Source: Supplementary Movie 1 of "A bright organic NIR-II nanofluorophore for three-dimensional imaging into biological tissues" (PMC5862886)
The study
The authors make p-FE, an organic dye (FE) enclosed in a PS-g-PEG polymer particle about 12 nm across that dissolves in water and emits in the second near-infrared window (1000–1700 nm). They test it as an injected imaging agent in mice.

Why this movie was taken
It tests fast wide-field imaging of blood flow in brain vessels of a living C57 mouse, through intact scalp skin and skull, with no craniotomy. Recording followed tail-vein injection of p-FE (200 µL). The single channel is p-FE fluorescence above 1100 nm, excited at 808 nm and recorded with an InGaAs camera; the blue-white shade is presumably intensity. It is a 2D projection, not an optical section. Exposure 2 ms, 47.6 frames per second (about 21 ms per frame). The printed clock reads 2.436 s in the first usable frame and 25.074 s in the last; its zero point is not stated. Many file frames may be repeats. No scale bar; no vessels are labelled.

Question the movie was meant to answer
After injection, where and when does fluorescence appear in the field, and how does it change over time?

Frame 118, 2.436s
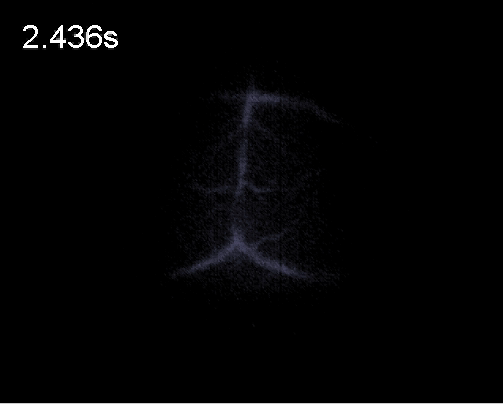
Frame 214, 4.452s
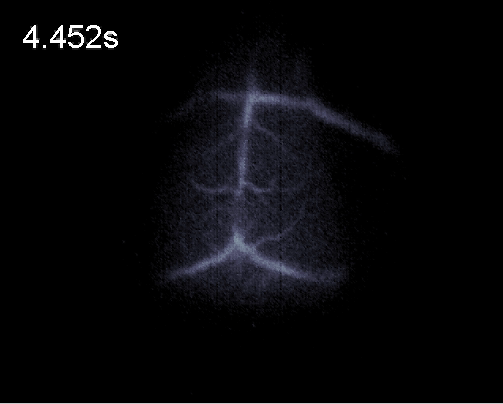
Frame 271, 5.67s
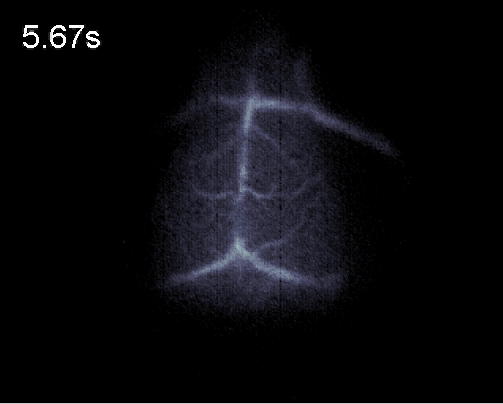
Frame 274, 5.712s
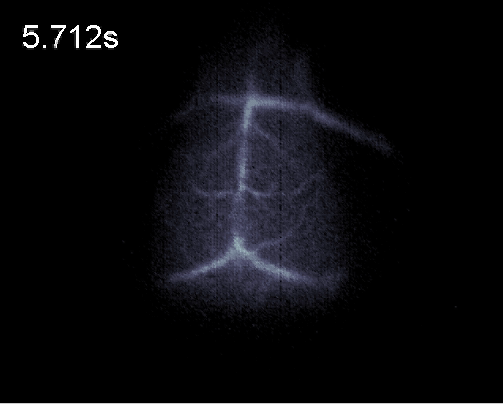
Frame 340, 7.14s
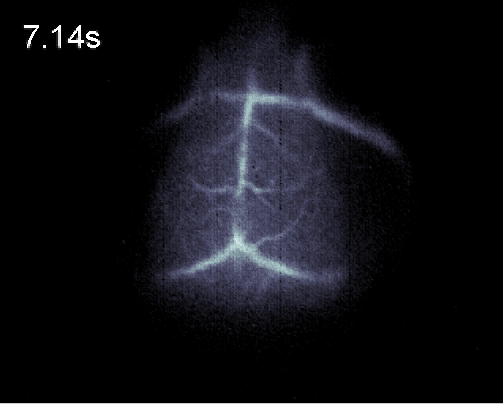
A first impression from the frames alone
The rostral outlet of the brain looks one-sided: one lateral vein appears sinus-fed, the other mainly face-fed. Seen: the sinus is continuous with the brighter lateral vein from the first frames, and the inner part of that vein is its brightest part. On the other side, the inner link from the midline to the bend stays dim even at 25 s, although the outer part and its snout streak have become bright and continuous with each other. The dim outer vein gains in step with its snout streak, not with the sinus. Known from other work cited in the notes: rostral rhinal veins join superficial temporal veins that also receive blood from around the eye. Inference: brain blood may leave rostrally mostly on one side, while the opposite outer vein carries mainly late facial blood. Thicker tissue over the dim link, or tilt, could also weaken it.

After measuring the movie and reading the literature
One forehead vein drains brain, the other face
In one mouse, dye timing suggests that the front vein on one side of the head carries mostly early brain blood, while its partner carries mostly later blood, probably from the face, plus a smaller share from the brain.

Not testable here: flow direction on the left, true calibre, and other mice. This is one movie of one mouse.

Blood can leave the front of a mouse brain sideways from the sagittal sinus through the rostral rhinal veins, which cross bone and join the superficial temporal veins; those also begin at the eye (PMC4466257). Each outer vein may thus mix brain and face blood. Here dye reaches cerebral veins seconds before the snout veins, so timing can hint at source.

The asymmetry is present. The left inner link has about half the contrast of its near-mirror right segment, though 0.74-0.96 of a segment further out. The stronger evidence is curve shape. Sinus contrast peaks near 12 s, then falls to about 0.8. Washout is missing at 11 of 11 positions along the left outer vein, but at 0 of 12 along the right outer vein and 1 of 5 on the left inner link; other flank choices give 9-11 of 11, 0-1 of 12 and 0-2 of 5. The switch lies within about a millimetre at the left bend, where the snout streak joins. Both streaks rise late, so the sides seem to differ in the size of the sinus stream rather than in having facial inflow at all.

Could dimming imitate this? Shading exists (55 vs 91 far from the midline, 131 vs 134 near it). But dimming, offsetting and clipping the right vein left its late/peak at 0.76 in 9 of 9 settings. Clipping does spoil left values before 6 s, which I do not use.

Several measurements weaken the reading. The left outer vein appears before its streak and leads it by about a second, so it is not simply in step with facial blood; a fit gives 26-42% sinus-like contrast. Raw fits give only about 50% sinus-like signal even on the right, so absolute shares are uncertain. My lags along the right vein are too short for transport at the authors' 2.59 mm/s, so they are not transit times. The dip at the bend occurs on both sides, so a dim gap alone does not show a small vein. Another head in Fig. 2c/3a has similar inner links, so any dominance may be individual.

The paper plots outward flow on the right only and I found no comment on sidedness. The anatomy is known. What is left is a modest single-animal case of unequal source mixing, about 70% likely as a reading of this recording; facial origin, direction and cause remain inferred.

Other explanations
(a) Dimming by tilt, bone or thicker tissue. Real as shading: tissue left/right 131/134 at 20 px, 116/123 at 35, 101/118 at 50, 55/91 at 80 px from the midline. Tested: right outer frames dimmed to 0.8, 0.6 or 0.4 with an offset of 0, 15 or 30 removed and clipped gave late/peak 0.76 in all 9 settings, never near 1.1. As sole cause of the timing step about 3%; as contributor to the dim inner link about 50%.
(b) Black-level clipping. In the same simulation mid/late fell only from 1.01 to 0.89 at worst, versus 0.6 seen. Clipped pixels at 7.2-9.0 s: 0% left outer, 13% left far. It does spoil the values before 6 s. About 3%.
(c) Scatter from the streak or late skin: the result survives five flank choices, and the segment furthest from the streak is the latest. Flank subtraction is not a full correction. About 10%.
(d) The left face as a whole is later: left streak and lateral tissue lag the right. It may exaggerate the difference but would not explain the right vein's sinus-like washout. About 20% as contributor.
(e) The left inner link does not reach the outer vein, and the early dye comes from another tributary: not excluded, about 15%. The bend gap fits the intraosseous course described in PMC4466257.

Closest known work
Nearest: PMC4466257 (opened, passages read), mouse MR, CT and ultrasound, n = 10. Same: rostral rhinal veins connect to the sinus and, after an intraosseous course, join the superficial temporal vein, which begins at the eye as angular and supraorbital veins; forward flow in the anterior sinus suggested from calibre; minor calibre asymmetry noted (e.g. IJVs, TSs). Left as new: time-resolved evidence, in one mouse, that the two sides differ in the source of their blood.
PMC10944460 (opened, passages read): two streams from the sagittal sinus open into the rostral rhinal veins; MR angiography of caudo-rostral flow, group means, malaria model. No side-by-side source split in the passages read.
PMC12021043 (opened, passages read) and PMC6273024 (opened, passages read): NIR-II mouse brain vessels; nothing on rostral outflow in the passages read.
PMC3485229 (search hit only, a check, not opened): ICG bolus-timing method in mice.

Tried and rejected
Front-lag tracking: right about 0-0.25 s, far shorter than transport at the authors' 2.59 mm/s would give; left unreliable; so no direction or speed is claimed. Raw two-source fits: right outer only 48-51% sinus-like, left outer 12-25%; reported as evidence against trusting absolute shares. Values before 6 s in the far left vein: clipped, not used. Apparent width as calibre: scatter-limited; similar widths neither support nor refute a smaller left link. Global left delay: left lateral tissue and streak are later, occipital scalp veins are not. Dimming and clipping simulated on the right vein: cannot reproduce the left kinetics. Ten literature searches (37 and none further) found no report of a one-sided rostral source; the exact number is the nine calls listed, and they cover openly licensed titles and abstracts only.

